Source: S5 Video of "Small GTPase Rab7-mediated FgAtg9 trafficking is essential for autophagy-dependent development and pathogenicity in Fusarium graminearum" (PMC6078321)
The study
The authors tag FgAtg9, the Atg9 homologue of the wheat head blight fungus Fusarium graminearum, with GFP and use live imaging, gene deletion and biochemistry to study where it is in the cell, how it moves and what it does. Atg9 is a multispanning membrane protein of the autophagy machinery.

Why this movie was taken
It shows the tagged protein in the wild-type background (strain PH-1) under nitrogen starvation (MM-N medium; the related figure states 2 mM PMSF was added), alongside a movie in nutrient-rich medium. Green is GFP-FgAtg9, expressed from the ToxA promoter; the grey image of the hypha appears to be transmitted light. Single panel, laser scanning confocal microscope. The printed clock runs from 0.195 s to 57.437 s over 29 frames, so about 2 s apart. Scale bar 10 µm.

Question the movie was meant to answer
Where is the GFP-FgAtg9 signal in a nitrogen-starved hypha, and how, if at all, does it move over about one minute?

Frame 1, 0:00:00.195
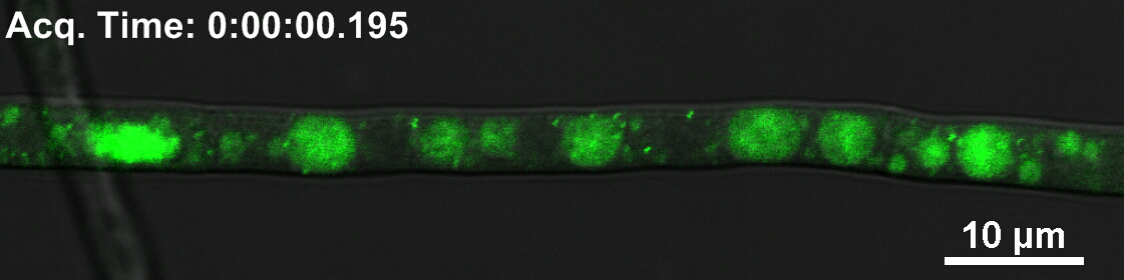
This hypha of *Fusarium graminearum* is a walled tube of cytoplasm whose round organelles are probably vacuoles, the fungus's digestive compartments. In yeast and other fungi, Atg9 is a multispanning membrane protein carried on small vesicles derived from the Golgi or endosomes; these help seed the autophagosome membrane, and Atg9 is largely retrieved rather than digested. Nitrogen starvation induces autophagy: autophagosomes enclose cytoplasm, fuse with the vacuole and release autophagic bodies, which proteases break down into reusable amino acids. PMSF inhibits serine proteases, so undigested material can build up in the lumen, as autophagic bodies do in this fungus under the same treatment (PMC4674805).

The hypha already holds GFP-FgAtg9 signal in two places. Most fills large bodies that match sharp-edged round organelles in the transmitted-light image. The largest rounded one is about 5.5 µm long and nearly spans the cell; the brightest is irregular, about 6.6 µm long, and shown at the display ceiling, so its inside cannot be read. Filled interiors, rather than bright rims, suggest tagged material inside the lumen, perhaps on autophagic bodies, although no vacuole marker confirms this and GFP clipped from Atg9 would look similar. ToxA-driven expression may also increase the load. The rest sits in small, sharp puncta in the cytoplasm and beside the large bodies, plausibly Atg9 vesicles or autophagosome assembly sites. The next minute tests whether these puncta travel along the hypha or stay put; one frame cannot tell.

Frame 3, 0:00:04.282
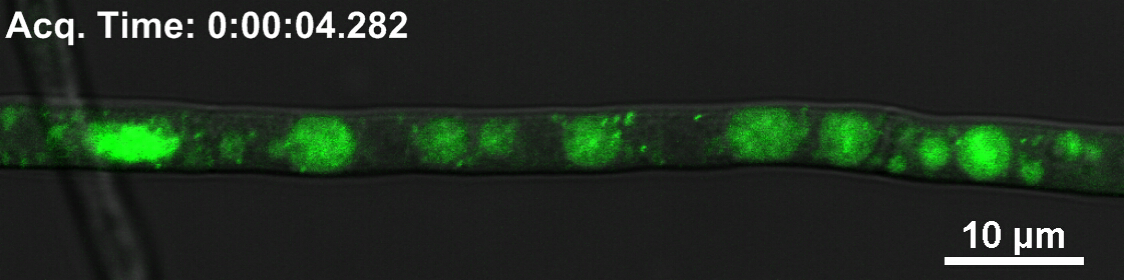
The tagged protein is behaving as two pools: small, mobile carriers in the cytoplasm and a large store that stays put. One punctum lying under the hyphal wall, between two large vacuoles, creeps along it in the same direction in both steps, about 0.6 µm in 4 s. Another nearby shifts only about 0.3 µm. That is much slower than the micrometre-per-second motor runs known for early endosomes in other fungi, so confined diffusion, loose tethering or slow drift of the cytoplasm fits as well as transport.

Elsewhere, a bright double spot beside a fainter vacuole becomes a single, dimmer one, while several puncta now sit along the edge of the next vacuole, near mid-hypha. These may have left or entered the thin optical section, so neither fusion nor delivery is shown.

The large bodies keep their places and outlines and lose only about 5% of their signal, as slight bleaching or settling of focus would cause. Their finest grain changes with every frame and is probably mostly detector noise. Broader bright patches inside several of them persist, which noise would not do; these could be clustered lumenal material or simply thicker parts of the body.

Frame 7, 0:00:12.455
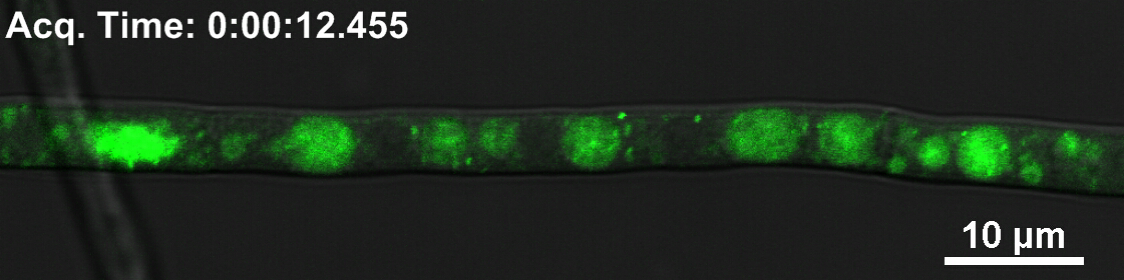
The small FgAtg9 carriers move in short, irregular steps, and most stay close to a vacuole. The punctum under the hyphal wall, which earlier crept steadily, slips back about 0.4 µm at 6 s, regains that ground by 8 s and then nearly holds, so it keeps the 0.6 µm it first gained. Such back-and-forth motion argues against a smooth motor run, but the gain was not cancelled, so slow drift remains possible beside tethering or diffusion in crowded cytoplasm.

Beside the mid-hypha vacuole, puncta brighten, dim and regroup within a micrometre or so of its edge, ending as one bright spot near the wall with dimmer ones along the same edge. Farther along, a bright, elongated punctum appears at the fainter vacuole's margin by 10.4 s and is more compact at 12.5 s. It may be an assembling autophagosome site, or a carrier that drifted into the optical section; two-second gaps cannot link it to earlier spots.

The large vacuoles hold position and signal. No punctum visibly enters one, so how their load arrived remains unseen.

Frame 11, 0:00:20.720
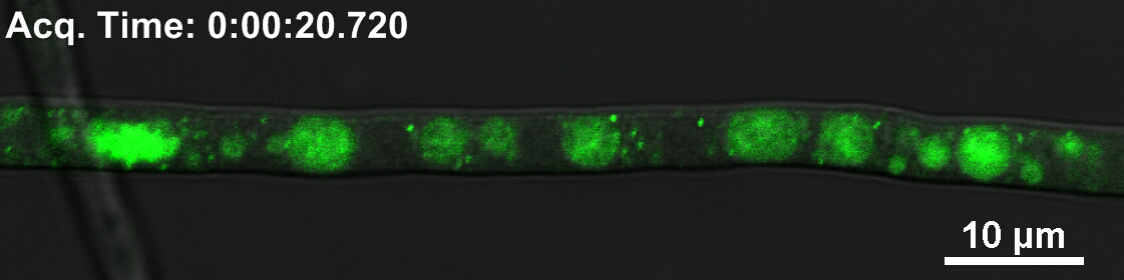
The FgAtg9 puncta keep jostling within small territories, and still nothing shows fast, long-distance transport. The punctum under the wall between two large vacuoles edges on slowly, about 0.4 µm in 8 s and now mainly inward from the wall. It has not been reeled back, so a fixed tether fits poorly; loose attachment to something that moves, or slow diffusion, fits better. Another, near the fainter vacuole's margin, shifts about 0.6 µm in one step, then nearly stops and looks sharper and brighter. More tagged protein may be gathering there, as at an assembly site, but a carrier settling into the optical section would look the same.

The punctum beside the mid-hypha vacuole creeps about 0.6 µm toward that vacuole and ends at its edge. That is contact at most, since the spot stays distinct and no signal passes into the lumen. In yeast, autophagosomes assemble next to the vacuole, so such lingering could have a function, but crowding between wall and vacuole could also hold puncta there. A new punctum appears beside another vacuole in the last frame, origin unknown.

The large vacuoles keep their place and load.

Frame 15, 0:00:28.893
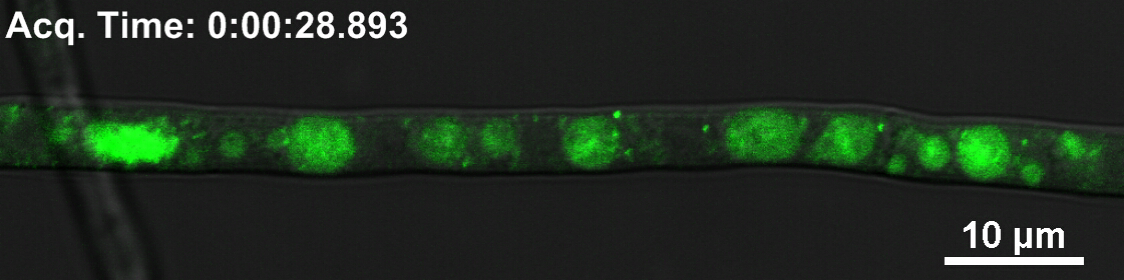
One FgAtg9 punctum now fades almost to nothing without travelling. Beside the fainter vacuole, the spot I had considered a possible assembly site dims step by step over 8 s, shifting only about 0.5 µm and ending as a faint smudge. Its earlier brightening has therefore reversed, which weakens the idea of steady recruitment. Drift out of the optical section is the simplest explanation; dispersal of a vesicle cluster is possible. Bleaching alone is unlikely, because the punctum by the mid-hypha vacuole stays bright. No signal passes from the fading spot into its neighbouring vacuole.

That mid-hypha punctum lingers at the vacuole's edge, then ends about 0.5 µm nearer the wall, so its contact with the vacuole was not a committed step toward fusion. The punctum that began under the wall between two large vacuoles moves another 0.5 µm or so the same way, inward and toward the next vacuole, at well under 0.1 µm/s. Other spots flash up at vacuole margins for a single frame, as expected if carriers jostle through a thin section.

The large vacuoles keep their load, but the one beyond the largest rounded vacuole, round until about 20 s, grows a tapered tail along the opposite wall from 23–25 s. A soft compartment deforming, or a small neighbour joining its outline, could do this.

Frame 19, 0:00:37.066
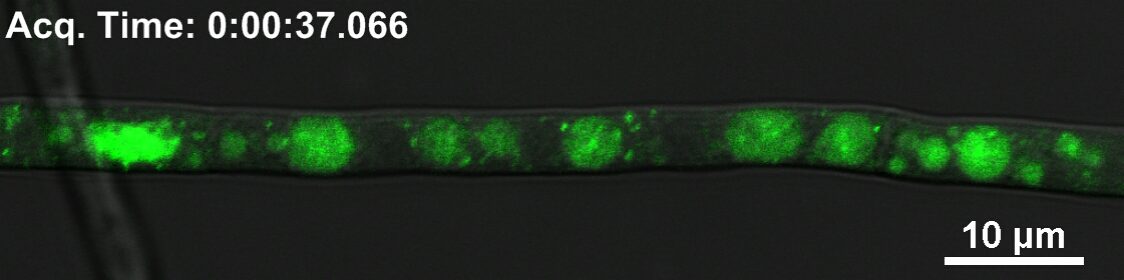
The FgAtg9 carriers beside the mid-hypha vacuole rearrange without moving far. The bright punctum between that vacuole and the wall holds still for 2 s, looks stretched at 33 s, then shifts about 0.6 µm along the wall, away from the vacuole. By 37 s several dimmer spots occupy the area. A vesicle cluster coming apart would look like this, but so would one carrier sinking out of the section while others drift in. Meanwhile a punctum on the vacuole's opposite side brightens, and the two-second gaps give no reason to link them.

The punctum that began under the wall between two large vacuoles shows the clearest net travel so far. By 35 s it lies about 1.9 µm from where it started, having drifted along the hypha and inward at about 0.05 µm/s, while the vacuoles on either side stayed put; then it is nearly lost by 37 s. This is too slow for a typical motor run, and local flow, cytoskeletal drift or diffusion with a chance bias could each cause it. Another punctum stays at its vacuole's margin throughout, in the gap facing a probable septum, changing shape but barely position. Confinement thus describes most carriers, but not all.

That vacuole becomes pear-shaped, lengthening from about 3.5 to 4 µm, without gaining signal. No delivery into a lumen is visible.

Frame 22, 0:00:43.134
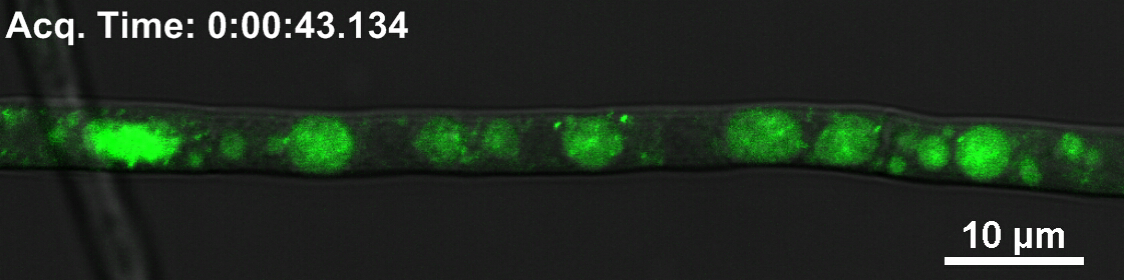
The FgAtg9 carriers beside the mid-hypha vacuole regroup again. Several dim spots give way to one bright punctum between vacuole and wall by 41 s, and it persists to 43 s. The earlier scattering was therefore no lasting breakup. Carriers could be clustering reversibly, or one could have returned to the optical section. Nearer the opposite wall, a dimmer punctum that had sat at this vacuole's edge makes two steps of about 0.7 and 0.6 µm and ends about 1.1 µm farther from the vacuole, provided it is the same spot. Across the vacuole, another punctum shifts about 0.5 µm away from its edge, while the one at a neighbouring vacuole's margin still holds its position, as tethering would predict.

The fainter vacuole gives the nearest thing yet to delivery. A punctum just off its edge dims, loses its outline by 41 s, and the vacuole's margin then tapers to where it sat. Docking or fusion is possible, but so is the punctum leaving focus as the soft vacuole bulges. No signal is seen spreading into the lumen, and a second nearby spot fades and faintly reappears without merging. The large vacuoles keep their load.

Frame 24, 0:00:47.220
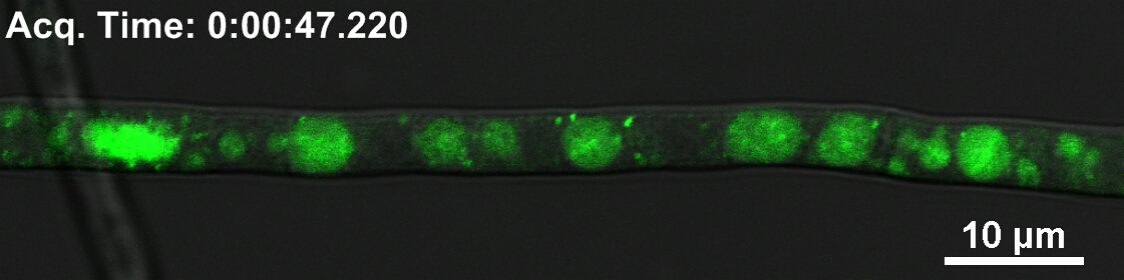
New FgAtg9 puncta appear along the narrow gap between the mid-hypha vacuole and the wall, while the bright punctum already there persists. At 45 s a short row of spots lines the vacuole's edge; the brightest newcomer sits more than 3 µm from the older punctum, too far for it to look like a piece of the same spot. By 47 s the row has thinned to two spots on one side of the vacuole and, on the other, the older punctum, which keeps its brightness, looks stretched and sits about 0.5 µm farther out. The newcomers may be carriers sliding in over the vacuole membrane or cytoskeleton beneath the wall, though a slight change of focus could also reveal several at once. The outer punctum and the one at the neighbouring vacuole's margin stay within about 0.3 µm.

At the fainter vacuole, the tapered margin I considered a possible sign of docking becomes dim and blunt, with no gain inside the lumen, so fusion looks less likely than a soft vacuole changing shape. The punctum near the wall beside it becomes clearer almost in place. The large vacuoles keep their load.

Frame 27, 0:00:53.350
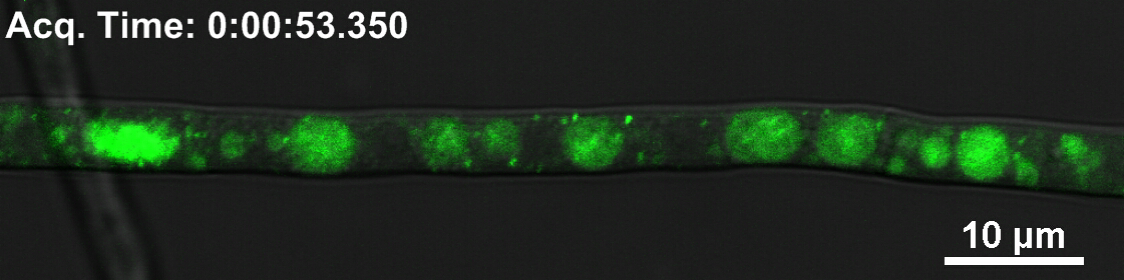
The FgAtg9 carriers keep turning over in place. The punctum that had held its position longest, at the margin of the vacuole beyond the largest rounded one, loses about half its contrast between 49 and 51 s and stays a blurred spot at 53 s, having moved only about 0.3 µm. Its contents may be dispersing, but tilting out of the optical section would look the same. The punctum near the wall by the fainter vacuole fades too, almost in place. A dim patch then shows at that vacuole's edge, more than 1 µm away, too far and too faint to count as delivery.

Meanwhile, a punctum returns between the two large vacuoles, sharpest at 51 s and within about 0.3 µm of where the drifting one was last clear at 35 s. The same carrier may have come back into focus, although another could occupy that place. Another brightens by 51 s under the opposite wall, beside a small vacuole, and stays within about 0.4 µm. At the mid-hypha vacuole, two spots blur into one stretched spot at 49 s, then separate again, so closeness here did not mean fusion. The bright punctum across that vacuole barely moves. The large vacuoles keep their load.

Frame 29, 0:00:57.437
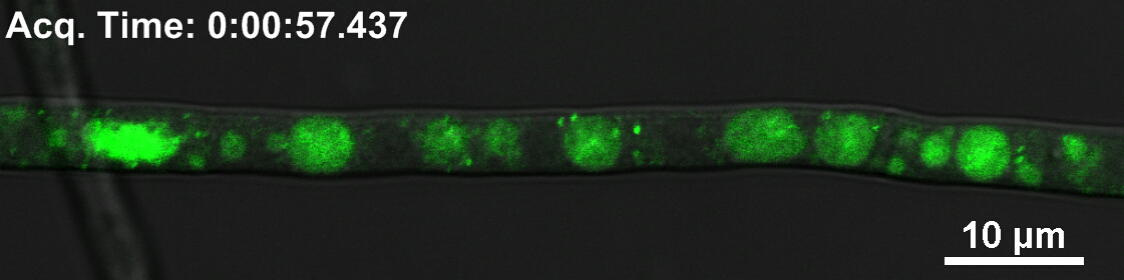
The FgAtg9 carriers end the minute still exploring small territories, although a quiet one can suddenly shift. The bright punctum between the mid-hypha vacuole and the wall, almost still until 55 s, moves about 0.9 µm by 57 s, inward from the wall and away from the vacuole. This is one of the larger steps seen here, but a single step cannot separate release from a tether, diffusion or a brief motor pull. A second spot sharpens deeper in the cytoplasm, where a faint one already lay, so it need not have split off. Across that vacuole, the paired spots remain separate.

The punctum at the vacuole margin facing the probable septum dims further at 55 s, then sharpens again at 57 s in the same place, so its fading was reversible and focus is the likelier cause. The one between the two large vacuoles is bright at 55 s and dim at 57 s, and the one by the small vacuole is lost by 55 s.

The large vacuoles keep their load apart from roughly a tenth lost over the minute, most of it early, as bleaching would give; none gains signal. Overall, the movie shows mostly local puncta, one of which drifted slowly, beside a stable, probably lumenal store; neither fast long-range transport nor delivery into vacuoles is resolved. Without an autophagosome marker, the puncta's identity remains open.

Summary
In this nitrogen-starved hypha, GFP-FgAtg9 occurs as a large, stable store and a small, restless population of puncta. In yeast, Atg9 vesicles help seed autophagosomes, which deliver cytoplasm to the vacuole for recycling. From 0.2 to 57.4 s the store fills large bodies, probably vacuoles, which keep their positions and lose only about a tenth of their signal, as bleaching would give. Two change outline: one grows a tapered tail from about 23–25 s and is rounder again by about 51 s. With PMSF present, the store could be undigested tagged material or clipped GFP.

The puncta jostle beside vacuoles and under the wall, mostly within about a micrometre. One that began under the wall is an exception: despite a step back at 6 s, it drifted about 1.9 µm by 35 s, at about 0.05 µm/s, before it was lost from view. Another dimmed almost in place between 21 and 29 s. Beside the mid-hypha vacuole, spots scattered by 37 s and became one by 41 s; that one persisted while new spots appeared across the vacuole at 45 s. The largest late step, about 0.9 µm, came at 55–57 s. A possible docking at 41 s was not supported by 47 s, and no delivery into a lumen was resolved.

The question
The movie answers this partly. Location is clear at the level of compartments: most GFP signal fills large bodies that match round organelles in transmitted light, probably vacuoles, and the rest forms cytoplasmic puncta, many beside those bodies, as the frames at 0.2, 12.5 and 57.4 s show. Without vacuole or autophagosome markers, their identities stay inferred, and GFP fluorescence in a lumen need not be intact FgAtg9. In the same fungus under the same starvation and PMSF treatment, the autophagy marker GFP-FgAtg8 collects in dye-marked vacuoles and free GFP is released (PMC4674805), which makes both readings plausible.

Movement is partly answered. The large bodies stay put, while puncta shift locally, as at 12.5, 37.1, 47.2 and 57.4 s, with one slow drift to 35 s. No fast long-range run is resolved, but two-second gaps and one thin section could miss such runs. This movie alone cannot show that starvation caused the pattern. The companion movies point that way: the nutrient-rich hypha holds many puncta and no such bright, filled bodies, and the starved hypha lacking FgRab7, a protein needed for fusion with vacuoles, lacks them too. Each is a single hypha.

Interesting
1. Neighbouring vacuole-like bodies differ in brightness throughout, and the brightest, shown at the display ceiling, also has an irregular outline. They could differ in autophagic load, proteolysis or acidity, since acid dims GFP. The difference is clear, its cause unknown. A vacuole dye, a pH sensor, a no-PMSF control and a GFP-cleavage immunoblot would help separate these.

2. Puncta repeatedly occupy the edge of the mid-hypha vacuole. Over the whole hypha they are only about 1.5 times as dense within a micrometre of a large body as farther away. This could mark autophagosome assembly or contact sites, or simply crowding between vacuole and wall. I am moderately sure of the bias and unsure of its meaning. Imaging with an Atg8 marker and a vacuole-membrane marker, compared with randomised positions, would test it.

3. One punctum drifted slowly but persistently for 35 s, while another, almost still for several seconds, shifted about 0.9 µm by 57 s. Slow drift could reflect attachment to a moving cytoskeleton or local flow, and the step release from a tether; focus change and mistaken identity are alternatives for the step. In the companion latrunculin movie, puncta take shorter steps than in its DMSO control, so actin may contribute. Confidence is moderate for the drift and low for its cause. Faster volumetric tracking in starved hyphae, with and without actin or microtubule inhibitors, would test it.

